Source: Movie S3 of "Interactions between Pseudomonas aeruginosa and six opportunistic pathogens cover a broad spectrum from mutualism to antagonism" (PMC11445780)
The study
The authors grow P. aeruginosa alone or mixed with one of six other pathogenic bacterial species on agarose pads, follow single cells as they grow into microcolonies by time-lapse microscopy, and measure colony area, shape and growth direction.

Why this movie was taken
It is the representative movie for the pair P. aeruginosa and Escherichia coli, mixed 1:1 from exponential-phase cultures and placed at low density on a pad of reduced-strength tryptic soy broth with agarose, at 37°C. P. aeruginosa PAO1 carries a constitutively expressed GFP and appears green; E. coli MG1655 is untagged and is seen only in phase contrast (grey). The single panel overlays both channels. Widefield microscope, 60× oil objective, one image every 5 min for about 10 h; the clock at upper left reads hours:minutes:seconds. Scale bar 10 µm. Images were drift-corrected, so black borders at the edges are from the alignment.

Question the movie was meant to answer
How do colonies of each species grow, and how do their size, shape and position change over time, when the two share a pad?

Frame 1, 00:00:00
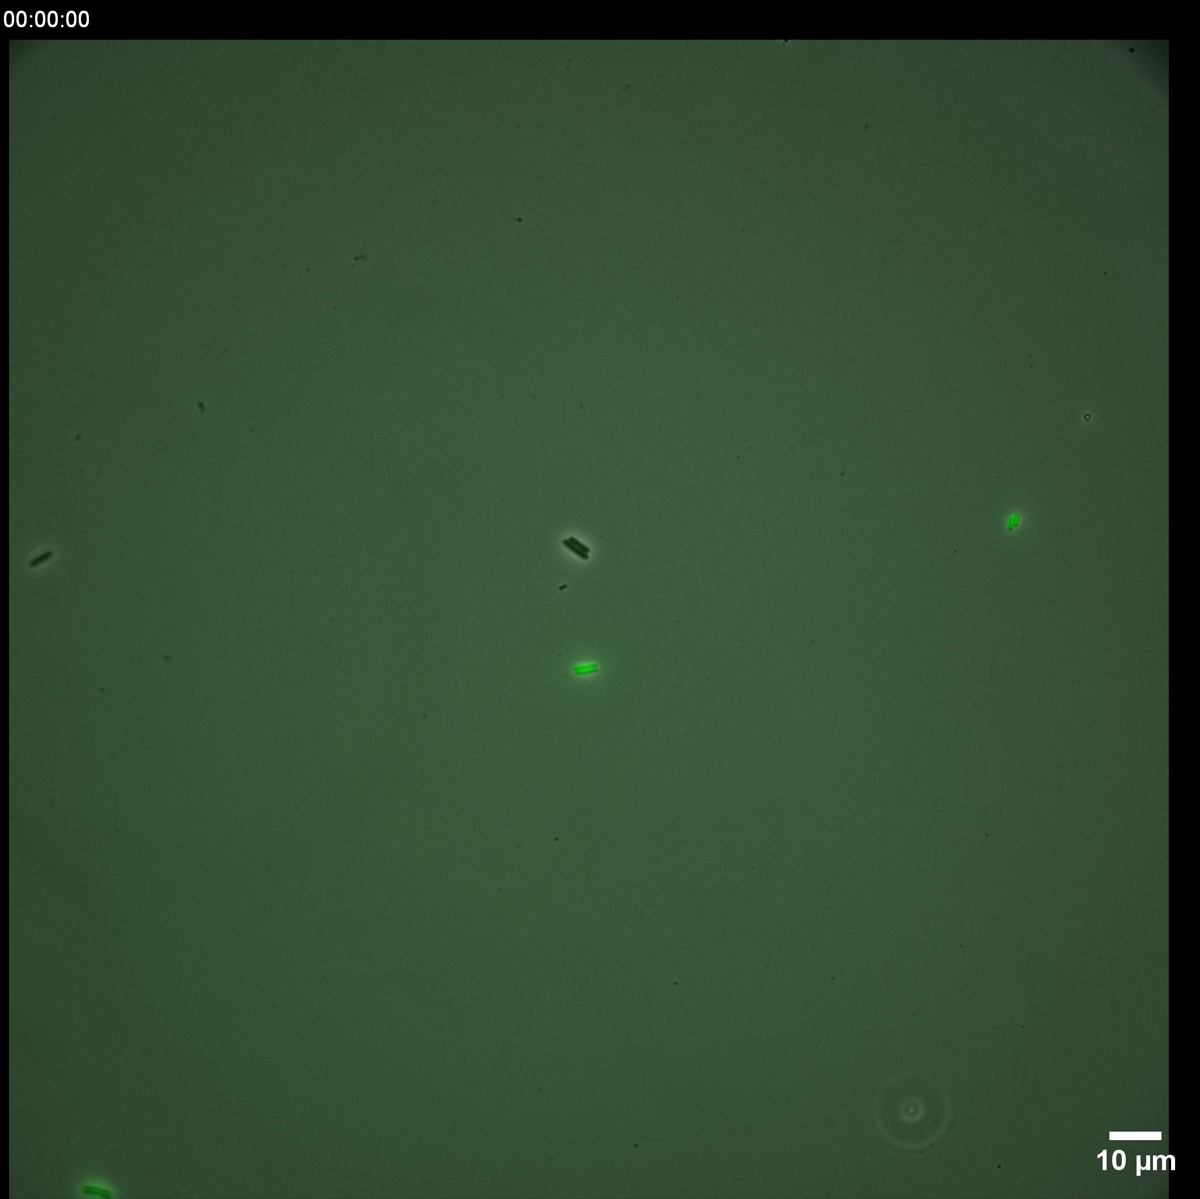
Two Gram-negative rods are starting out as isolated founders on a shared nutrient pad, each ready to build a clonal microcolony. Both species elongate along the side wall and divide at midcell. On agarose, daughters that stay trapped under the pad push on one another, so a colony usually begins as a row or bundle and then spreads as a single layer. *P. aeruginosa* PAO1 can also pull itself over surfaces with type IV pili, and it secretes siderophores, quinolones and other diffusible products; contact-dependent weapons such as its type VI secretion system need touching cells. The experiment therefore asks whether *E. coli* growth, colony shape or position depends on this neighbour, through shared nutrients, secreted molecules, pushing or motility.

At this moment the species are still apart. Near the centre, a compact *E. coli* pair, untagged and phase-dark, lies roughly 20–25 µm from two GFP-expressing *P. aeruginosa* cells lying side by side, probably recent sisters. A lone *E. coli* rod sits far to one side, and further *P. aeruginosa* lie at the opposite side and at a corner. With so few cells, nutrients are probably plentiful and any early interaction must act at a distance. The distant *E. coli* offers a useful, though not *Pseudomonas*-free, comparison.

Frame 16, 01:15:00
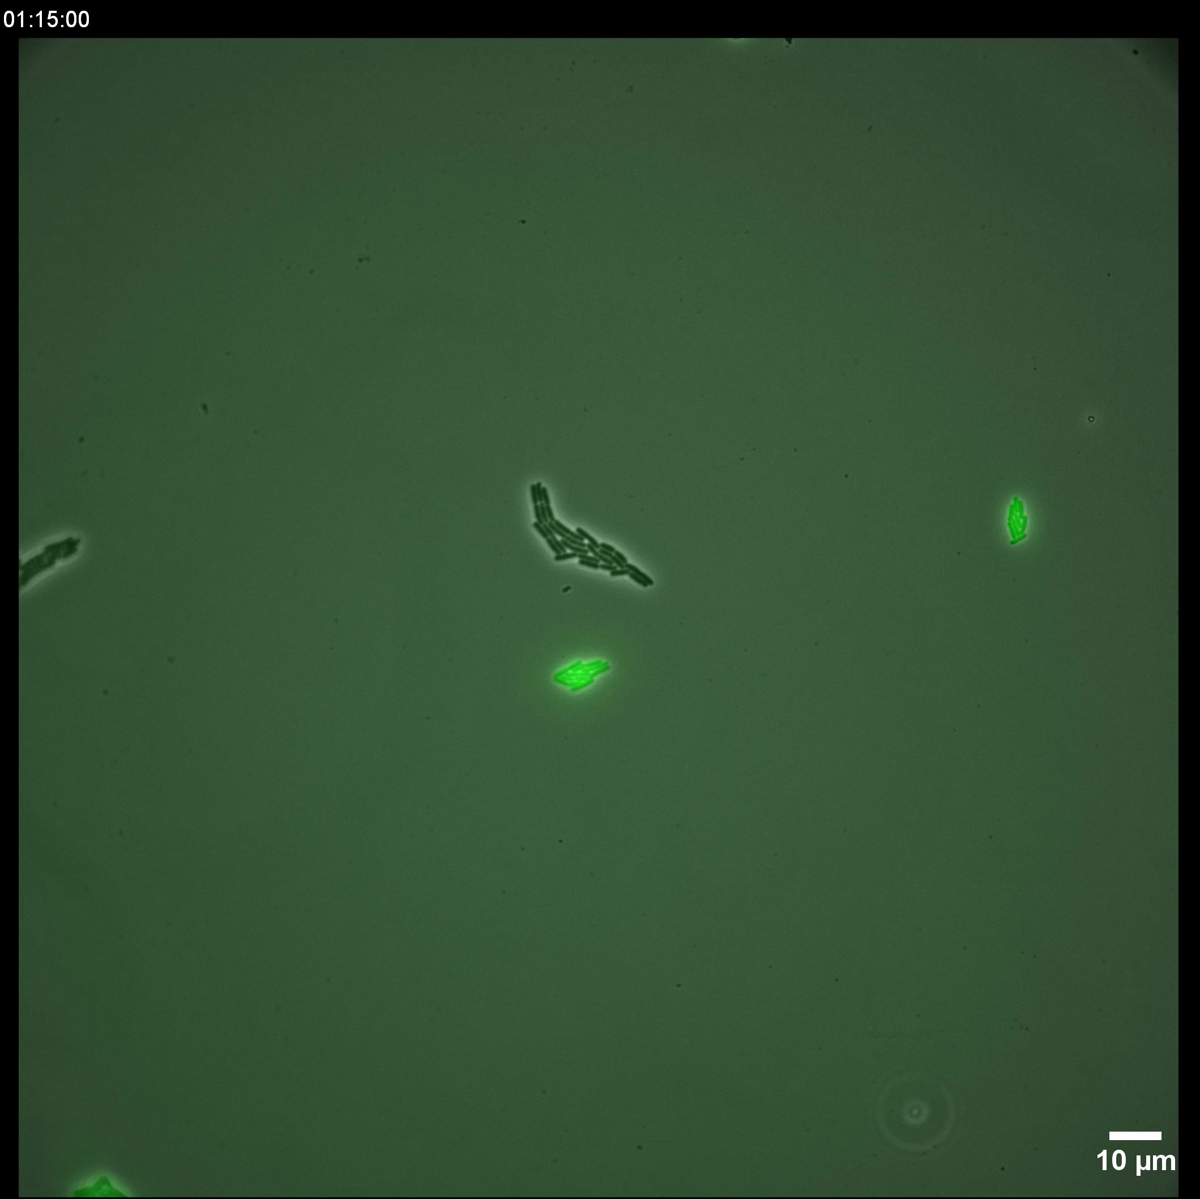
Both species have left their founder stage and are growing exponentially, with *E. coli* clearly ahead. The central *E. coli* pair has become roughly 25 cells, about three and a half doublings in 75 min or one every 20–23 min, while the neighbouring *P. aeruginosa* pair has grown by nearer two and a half doublings, one about every 30 min. The distant *P. aeruginosa* colony is smaller because its founders were shorter, but it doubles at the same pace, and the distant *E. coli* rod has also multiplied. The gap therefore probably reflects intrinsic growth rates on this medium rather than proximity to the other species.

The colonies also build different shapes. *E. coli* daughters stay aligned, first lengthening as a straight bundle, then kinking by about 40 min and later forming a bent chain about 30 µm long. Axial growth against friction with the pad probably makes the bundle buckle. *P. aeruginosa* daughters slide alongside one another into compact, spindle-shaped clusters that stay near their founding sites, showing no obvious twitching away. The central colonies remain separated, so contact killing cannot yet operate between them.

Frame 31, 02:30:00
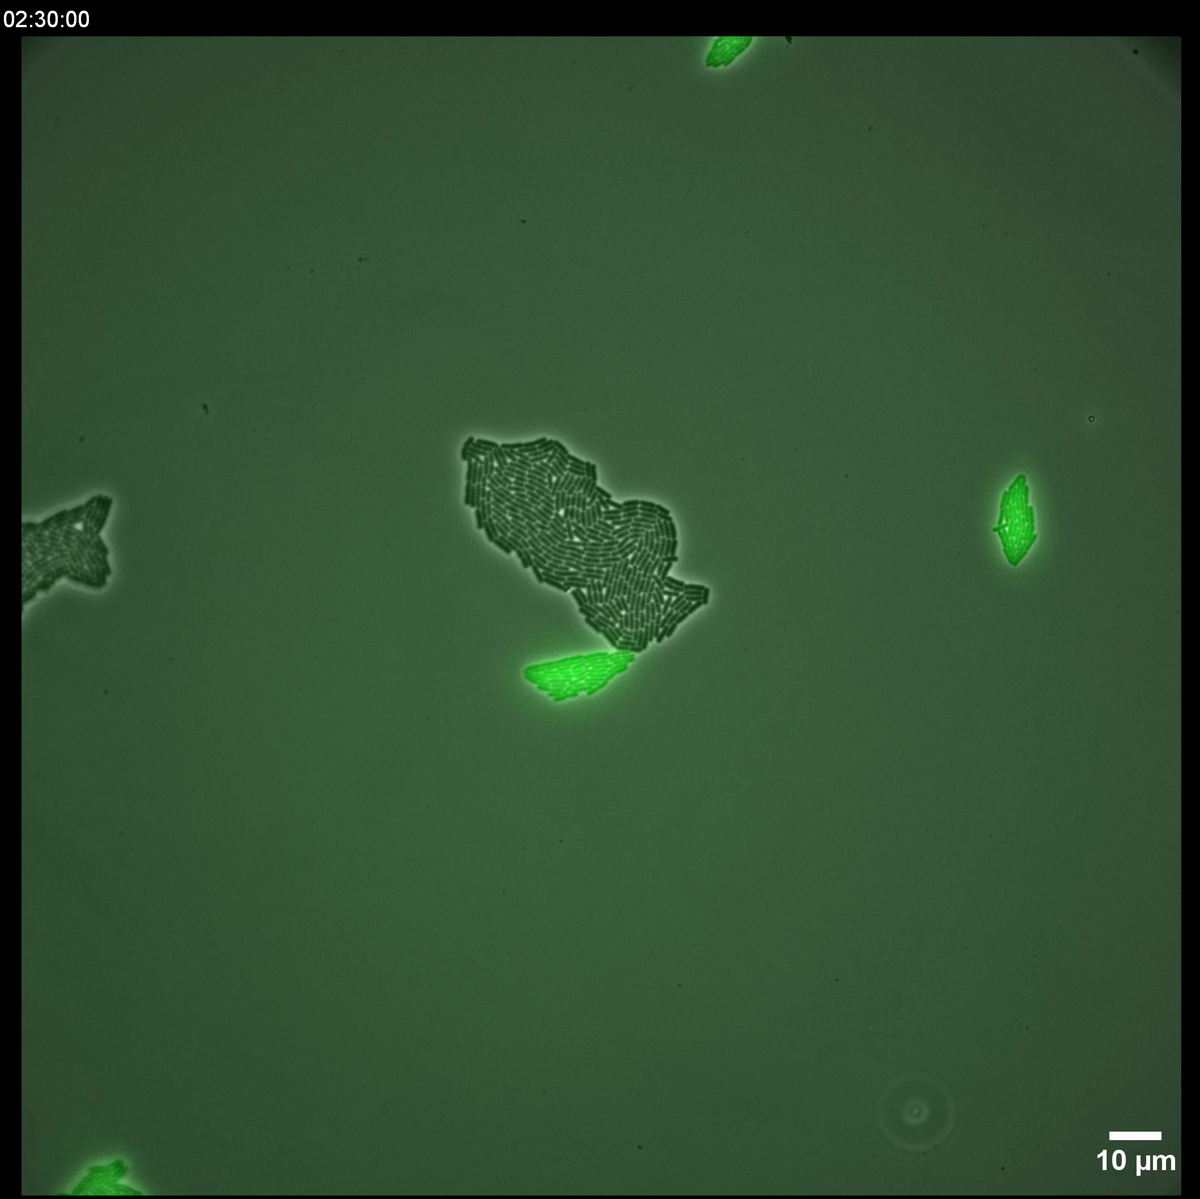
*P. aeruginosa* growth has abruptly stalled, shortly before the two central colonies touched. Both fully visible *P. aeruginosa* colonies kept doubling about every 32 min until roughly 02:05, then almost stopped by 02:20, beside *E. coli* and far from it alike, and their GFP signal fell by about a fifth over the same minutes. *E. coli* faltered too, its central sheet slowing from a 24 min doubling to its slowest near 02:10–02:15, but it recovered by 02:30. A shared change in the pad fits better than contact. Oxygen shortage is one guess, because *E. coli* can switch to fermentation and *P. aeruginosa* largely cannot; exhaustion of a preferred nutrient or *E. coli* acid could look similar.

Over the whole 75 min *E. coli* still grew about tenfold and the *P. aeruginosa* colonies three- to fourfold. The *E. coli* chain widened as its middle filled and its bent ends folded in, leaving a single-layered sheet of aligned patches facing different ways, which fits repeated buckling. An *E. coli* lobe reached the tip of the more uniformly aligned *P. aeruginosa* colony between about 02:20 and 02:30. Contact-dependent attack is now possible, but no *E. coli* cells visibly round up or lyse at the junction.

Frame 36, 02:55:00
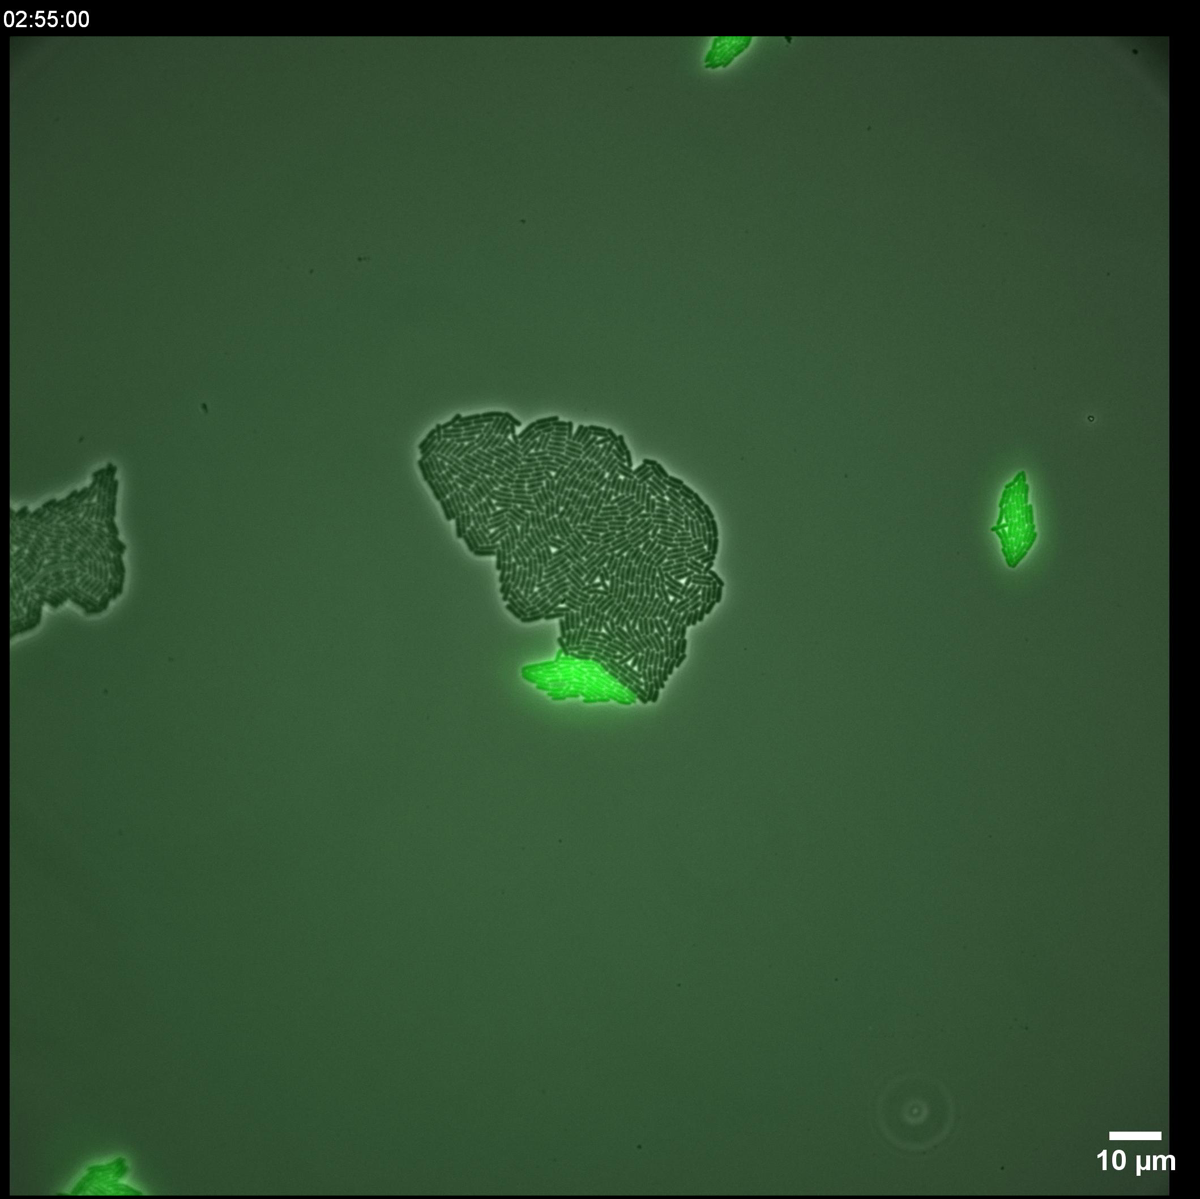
The faster-growing *E. coli* is now deforming its neighbour mechanically. The central *E. coli* sheet has nearly doubled in area in 25 min, having recovered fully from its brief falter, and one lobe has pressed down along the *P. aeruginosa* flank. The single-tip contact has become a broad, oblique front, and the *P. aeruginosa* end that pointed toward *E. coli* has been turned away by roughly 9 µm, while its opposite end has barely moved. The border stays sharp, without mixing, visible lysis or gaps opening on the *E. coli* side, so any contact-dependent killing is not yet apparent.

*P. aeruginosa* remains nearly stalled: the colony in contact and the distant, untouched one each gain only a few percent in area. Because the stall began before contact and is shared by both, *E. coli* touching them is not its cause. Hidden stacking is also unlikely to account for it, since their GFP does not brighten as a thicker layer should. *E. coli* elsewhere also keeps spreading. In the central sheet, the protruding tail is being absorbed as outward-bulging lobes fill in, with small gaps persisting where aligned patches meet.

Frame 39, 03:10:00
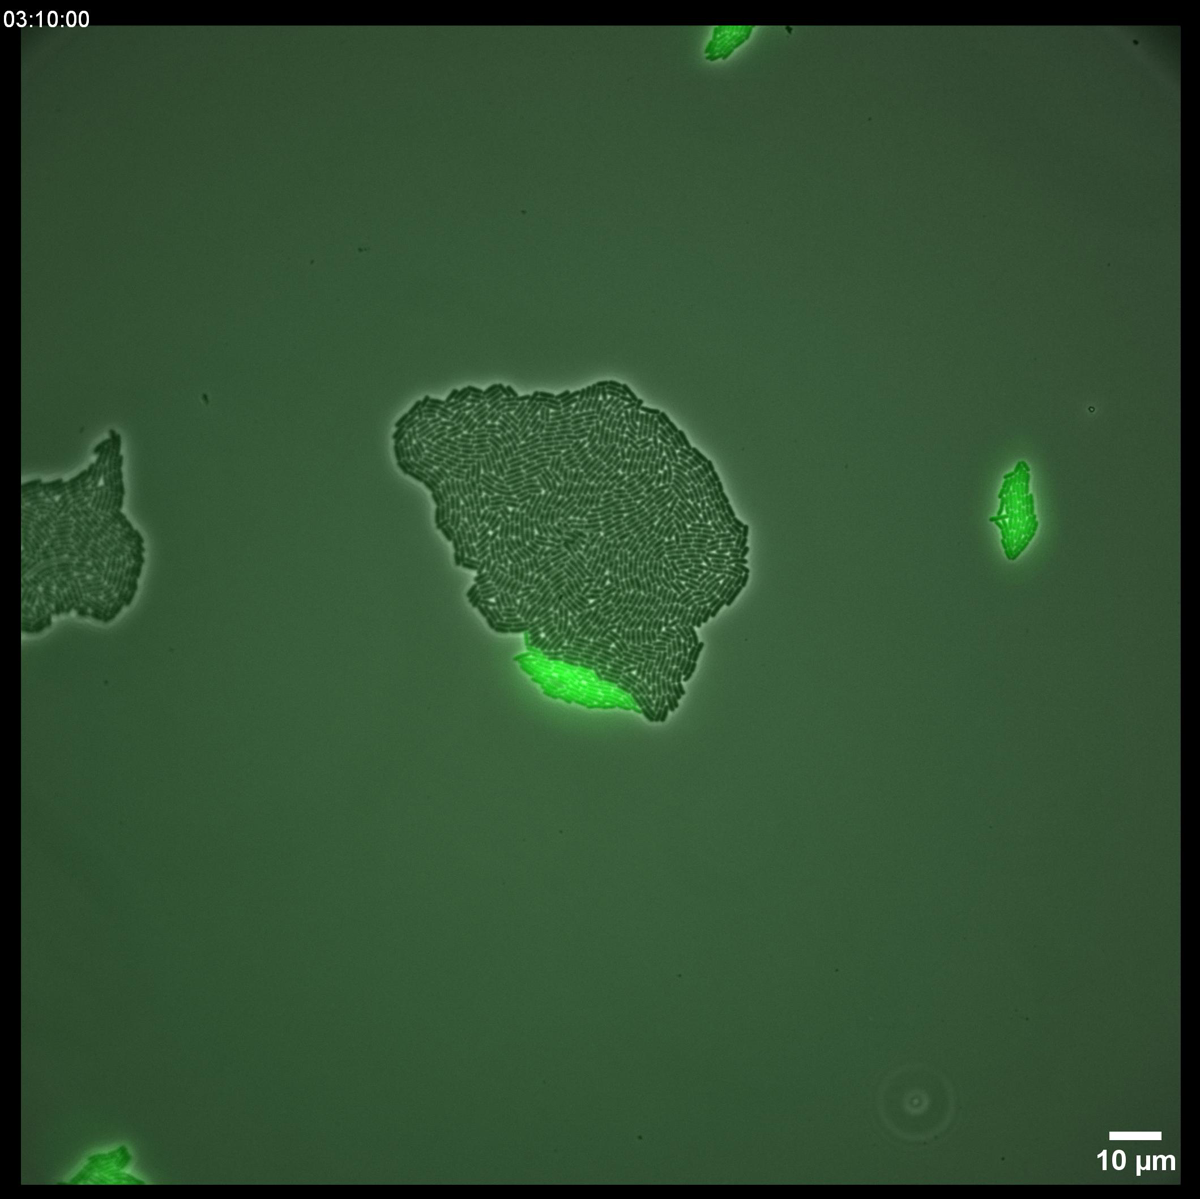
*E. coli* growth pressure is now turning the whole central *P. aeruginosa* colony, not just its near tip. The *E. coli* sheet enlarged by roughly 40% in 15 min and pushed the *P. aeruginosa* end beside its tail a few micrometres outward. The opposite end moved much less, so the colony now lies obliquely, as a lens along the front. A second *E. coli* lobe has reached its far shoulder, where a small *P. aeruginosa* point projects into the notch between lobes. The species still do not mix, and no lysis is visible.

Both fully visible *P. aeruginosa* colonies gained only a little area, so the distant one again argues against contact as the main brake.

Within the central *E. coli* sheet, growth has filled most edge clefts and shrunk the larger internal gaps, probably as compressed cells slide and reorient to pack better. The distant *E. coli* colony also bulges outward but keeps its narrow arm.

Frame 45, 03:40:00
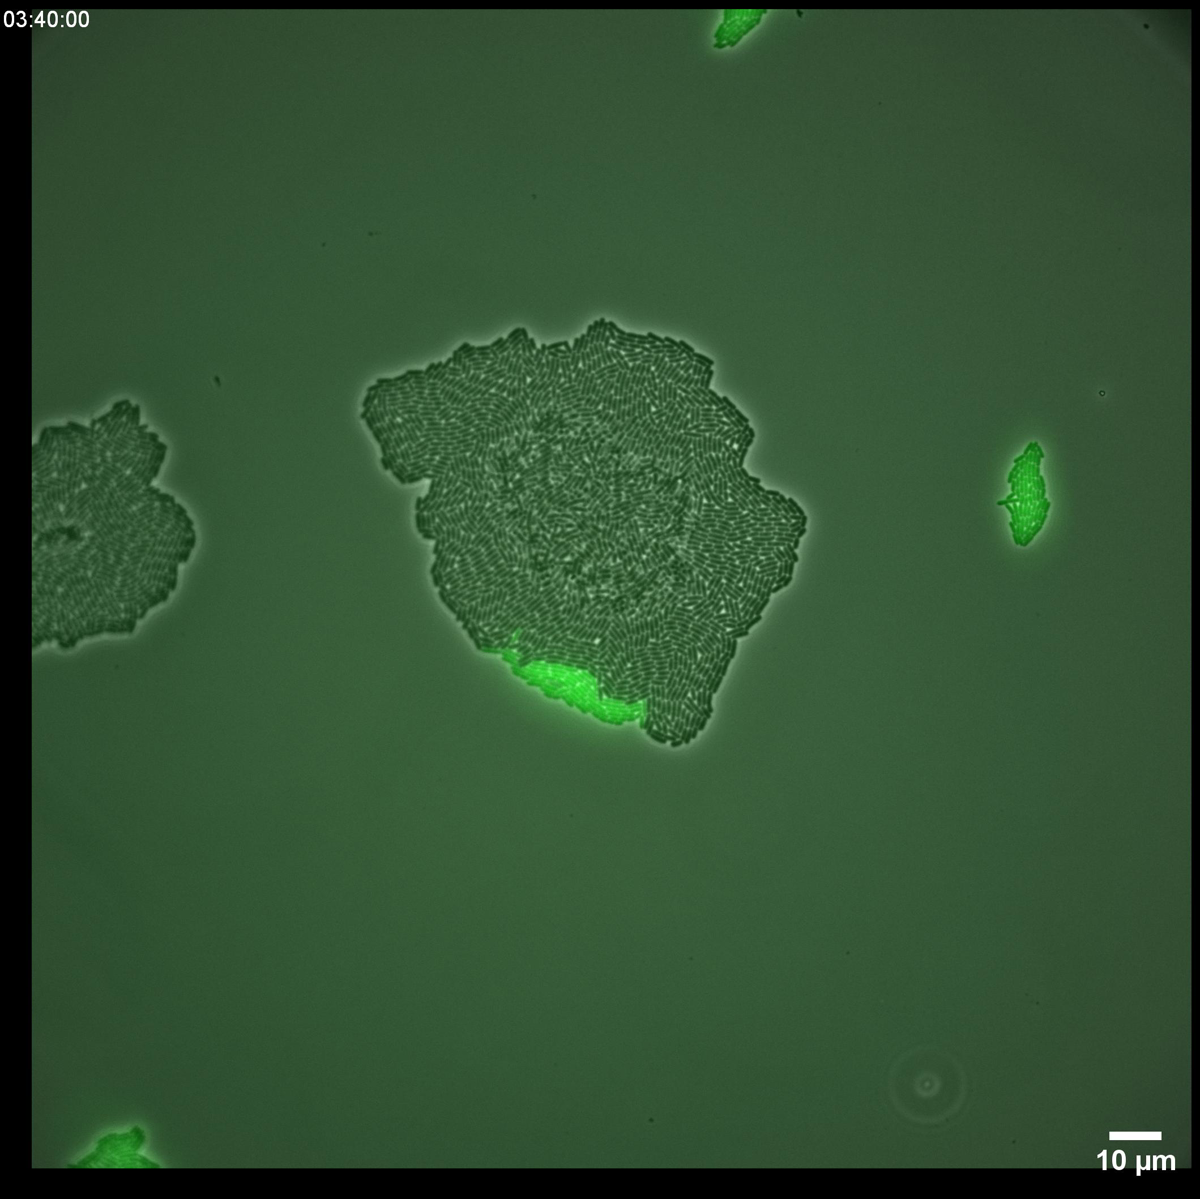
The central *E. coli* colony is breaking out of its single layer. At about 03:15 the regular cell pattern becomes disordered near the centre, and the disturbance spreads into a region roughly 40 µm across by 03:40. Its rim is dark and irregular, enclosing overlapping, less ordered rods. This is probably a second layer: in other *E. coli* colonies under agarose, compression peaks in the interior until cells tilt or slip out of the plane. The sheet's outline has grown by only about half in 30 min, slower than before, perhaps because some growth now goes into stacking. The distant *E. coli* colony starts a similar patch around 03:30 without touching *P. aeruginosa*, so contact is not required.

Meanwhile *E. coli* pressure flattens the central *P. aeruginosa* colony into a longer, thinner strip along the front. A few GFP-expressing cells trail into the *E. coli* edge at its far shoulder, probably caught between lobes. The untouched *P. aeruginosa* colony again grows only slightly.

